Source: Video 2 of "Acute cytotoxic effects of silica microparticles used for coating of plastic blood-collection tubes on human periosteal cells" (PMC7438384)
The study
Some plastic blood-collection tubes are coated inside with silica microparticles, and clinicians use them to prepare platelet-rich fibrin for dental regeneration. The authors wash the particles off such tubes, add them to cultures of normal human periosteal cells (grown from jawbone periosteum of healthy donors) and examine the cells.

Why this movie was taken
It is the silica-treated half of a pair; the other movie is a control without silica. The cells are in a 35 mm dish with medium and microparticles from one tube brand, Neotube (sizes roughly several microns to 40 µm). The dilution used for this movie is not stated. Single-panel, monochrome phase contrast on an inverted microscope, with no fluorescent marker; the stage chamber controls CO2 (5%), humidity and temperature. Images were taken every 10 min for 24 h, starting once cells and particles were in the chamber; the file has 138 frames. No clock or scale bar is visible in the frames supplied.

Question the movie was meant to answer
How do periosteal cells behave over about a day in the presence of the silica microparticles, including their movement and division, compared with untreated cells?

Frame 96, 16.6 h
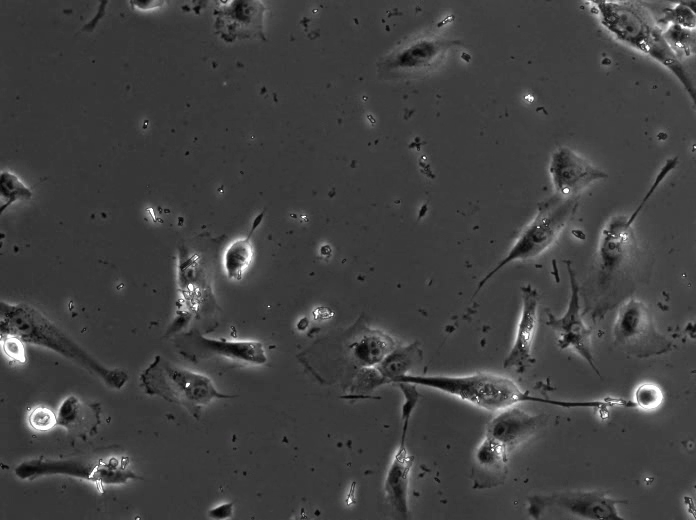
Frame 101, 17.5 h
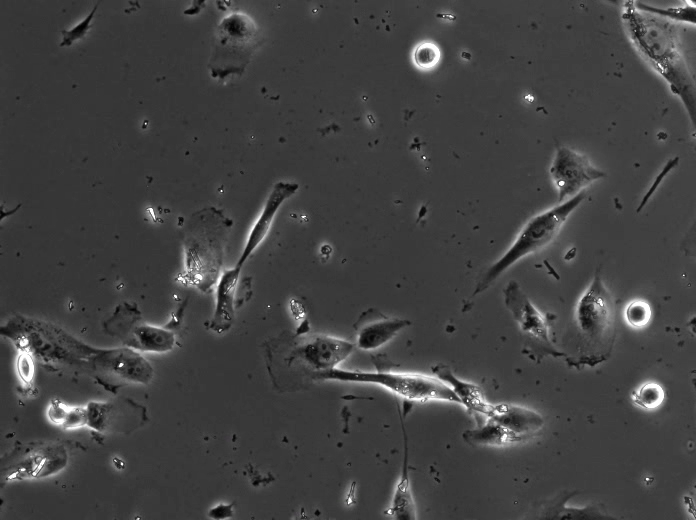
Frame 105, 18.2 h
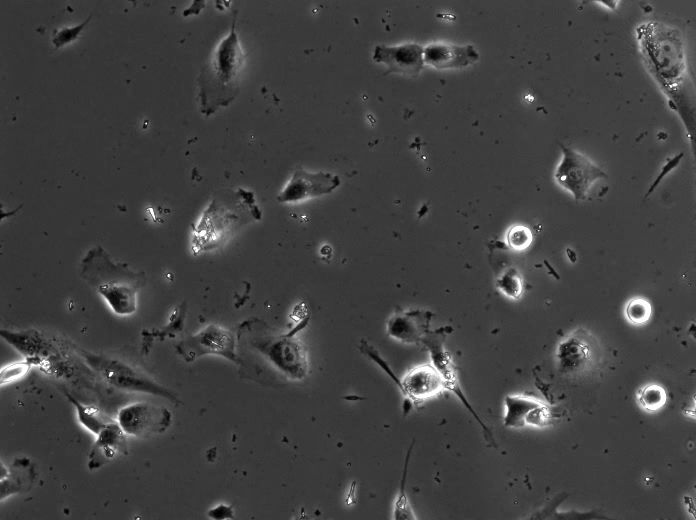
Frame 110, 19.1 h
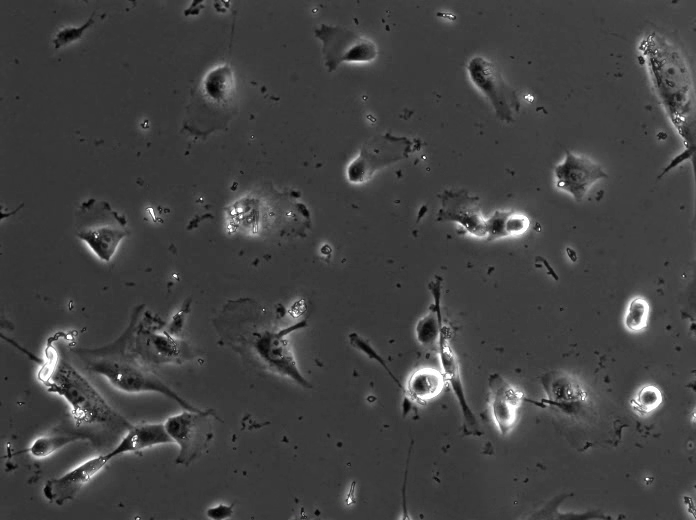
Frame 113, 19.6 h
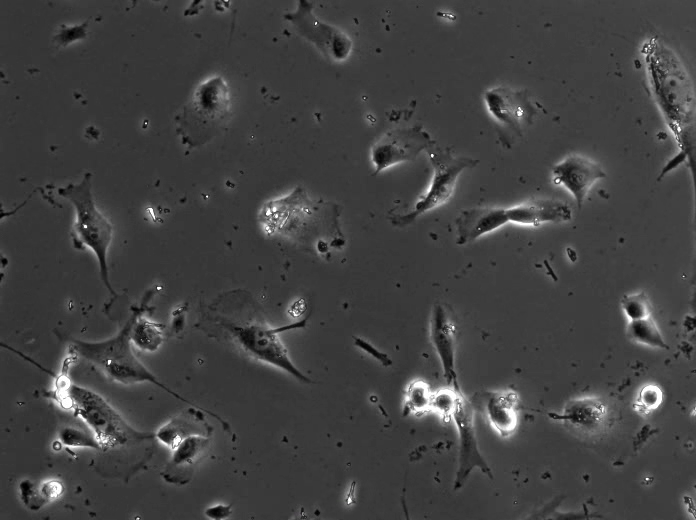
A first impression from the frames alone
A cell round for over six hours touches silica and respreads as one cell. Frames: the cell rounds by about 16.1 h, stays a single sphere until about 22.8 h, then flattens with no sister visible. The close-ups add that a bright rod lies against its margin at 17.0 h and bright pieces remain at that margin at 17.7-19.1 h, so the earlier statement that nothing ties it to silica was too strong: contact is visible, causation is not. Most cells here cleave 0.3-1.2 h after rounding. Known: prolonged mitotic arrest can end in slippage without cleavage, giving a tetraploid cell. Inference: slippage, with a mechanical or spindle disturbance by attached or engulfed particles as one possible cause. Non-mitotic rounding and a sister hidden by overlap remain open.

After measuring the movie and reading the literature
Cell stays round six hours, never divides
In a silica-treated dish one bone-lining cell (1 of 15 rounded cells scored there) balled up as dividing cells do, stayed round for about six hours, and flattened again without visibly splitting; nothing shows that silica caused this or that the cell was in mitosis.

What cannot be tested comes first: this movie has no chromatin marker, nuclei cannot be counted after respreading, and there is one field per condition. Mitosis, slippage, tetraploidy and any causal role of silica are therefore inference.

The observation itself stands, for 1 of 15 rounded cells scored in the silica movie. A well-spread periosteal cell at the right edge balls up within one or two frames (93-94) and remains a bright sphere through frame 130, about 6.2 h at the stated interval. Its halo radius is mostly that of an untouched cell that later cleaves. It reshapes at 127-128, rounds again at 129-130, slightly smaller, and flattens from 131 as one cell. I saw no furrow and no sister, though a neighbour overlaps it at 115-123.

Silica lies against the cell before it rounds and at its margin to about frame 116. A passing cell then carries silica away, and the sphere looks largely clean by 124-130.

Is it unusual? In the control, ten of eleven scored mother cells cleave in 3-7 frames and one in 13. In the silica movie, four early cells take about 2 frames and eleven late ones take from 3 to 26, with three not cleaving in the time available, the index among them. Late silica against control first gave p=0.014, but this does not survive checking: 0.09 with three control roundings I had left out, 0.19 with the early silica cells included, 0.55 with both. The early silica cells were faster than control. I do not claim a silica-wide delay.

Contact does no better. Late cells touching silica (5) and not touching it (6) do not differ, p=0.81, and 2 of 2 early silica-touching cells cleave in about 2 frames. Numbers are small, so a rare effect is not excluded.

Mitotic arrest ending without cleavage remains the leading reading, about 45%, because entry, size and shape resemble cells that divide. Detachment and re-adhesion is close behind, about 40%: silica-laden neighbours lie along the cell as it rounds, it re-rounds, and one small control cell also respreads undivided.

The paper says only that division 'seemed to be suppressed'; Fig. 5 shows a round cell at 16 h without comment. The nearest paper opened links amorphous silica nanoparticles to cytokinesis failure; chrysotile gives daughter fusion. What is left is one unexplained cell. A chromatin reporter over several dishes, timing touched and untouched mitoses, would decide.

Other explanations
1. Non-mitotic rounding/detachment and re-adhesion, about 40%. FOR: silica-laden neighbour processes lie along the cell as it rounds (91-94); re-rounding at 129-130; respreading follows a passing cell removing silica; 1 control cell rounds about 7 frames and respreads undivided. AGAINST: mitosis-like sphere for hours.
2. Mitosis with furrow failure or a binucleate exit hidden by overlap at 115-123, about 10%. FOR: oval shape then. AGAINST: no furrow in any frame.
3. Hidden or lost sister, or identity swap, about 5%. AGAINST: mother-sized sphere followed through the frames.
Cause, separately and untested: chance or a rare sick cell about 45%; a late stress across this field (silica, light, medium, density) about 40%, weakened by; silica contact itself about 15%.

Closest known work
Nearest opened: PMC10464468 (passages): amorphous silica nanoparticles cause cytokinesis failure and multinucleation, and earlier L-02 cells failed to divide completely and recombined. Same: amorphous silica, one cell where two are expected. Differs: nanoparticles, cytokinesis failure rather than hours of rounding with no furrow. Left as new: one periosteal cell with micron-scale tube silica, unexplained.
PMC4891019 (opened): chrysotile; daughters regress and fuse after hours. Resembles the left-edge pair, not the index.
PMC4910772 (opened): long carbon nanotubes disturb cytokinesis, short ones do not hinder division.
PMC5355243 (opened): asbestos binucleates through bridge regression.
Not opened, search openings only: PMC7098889 and PMC6274067 (slippage after arrest); PMC10620154 (light prolongs mitosis in fluorescence imaging); PMC9107555 (same tube silica on HL60 cells).

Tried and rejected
A silica-wide mitotic delay: suggested by a check (p=0.014) but fragile. Adding three left-out control roundings gives 0.09, pooling early cells 0.19, both 0.55, and early silica cells were faster than control. Kept only as a possibility.
Contact-specific delay: not found, p=0.81 late, 0.90 all; small n.
Drift or duplicates: rejected. Shape-based detector: lost the index when silica deformed the halo. Looser detector: recovered it as a 40-frame track but also linked silica clumps and mixed cells, so durations were read by eye; a long partly round silica-touching cell near (440,470), frames 116-138, was left out as a likely daughter.
Left-edge pair, two round bodies at 115-121 seen as one larger body at 122: the size test failed because the halos merge, so overlap, fusion and furrow regression are not separated.
Nuclear number after respreading: unreadable. Control gain differs (median 55 against 64, scaled).

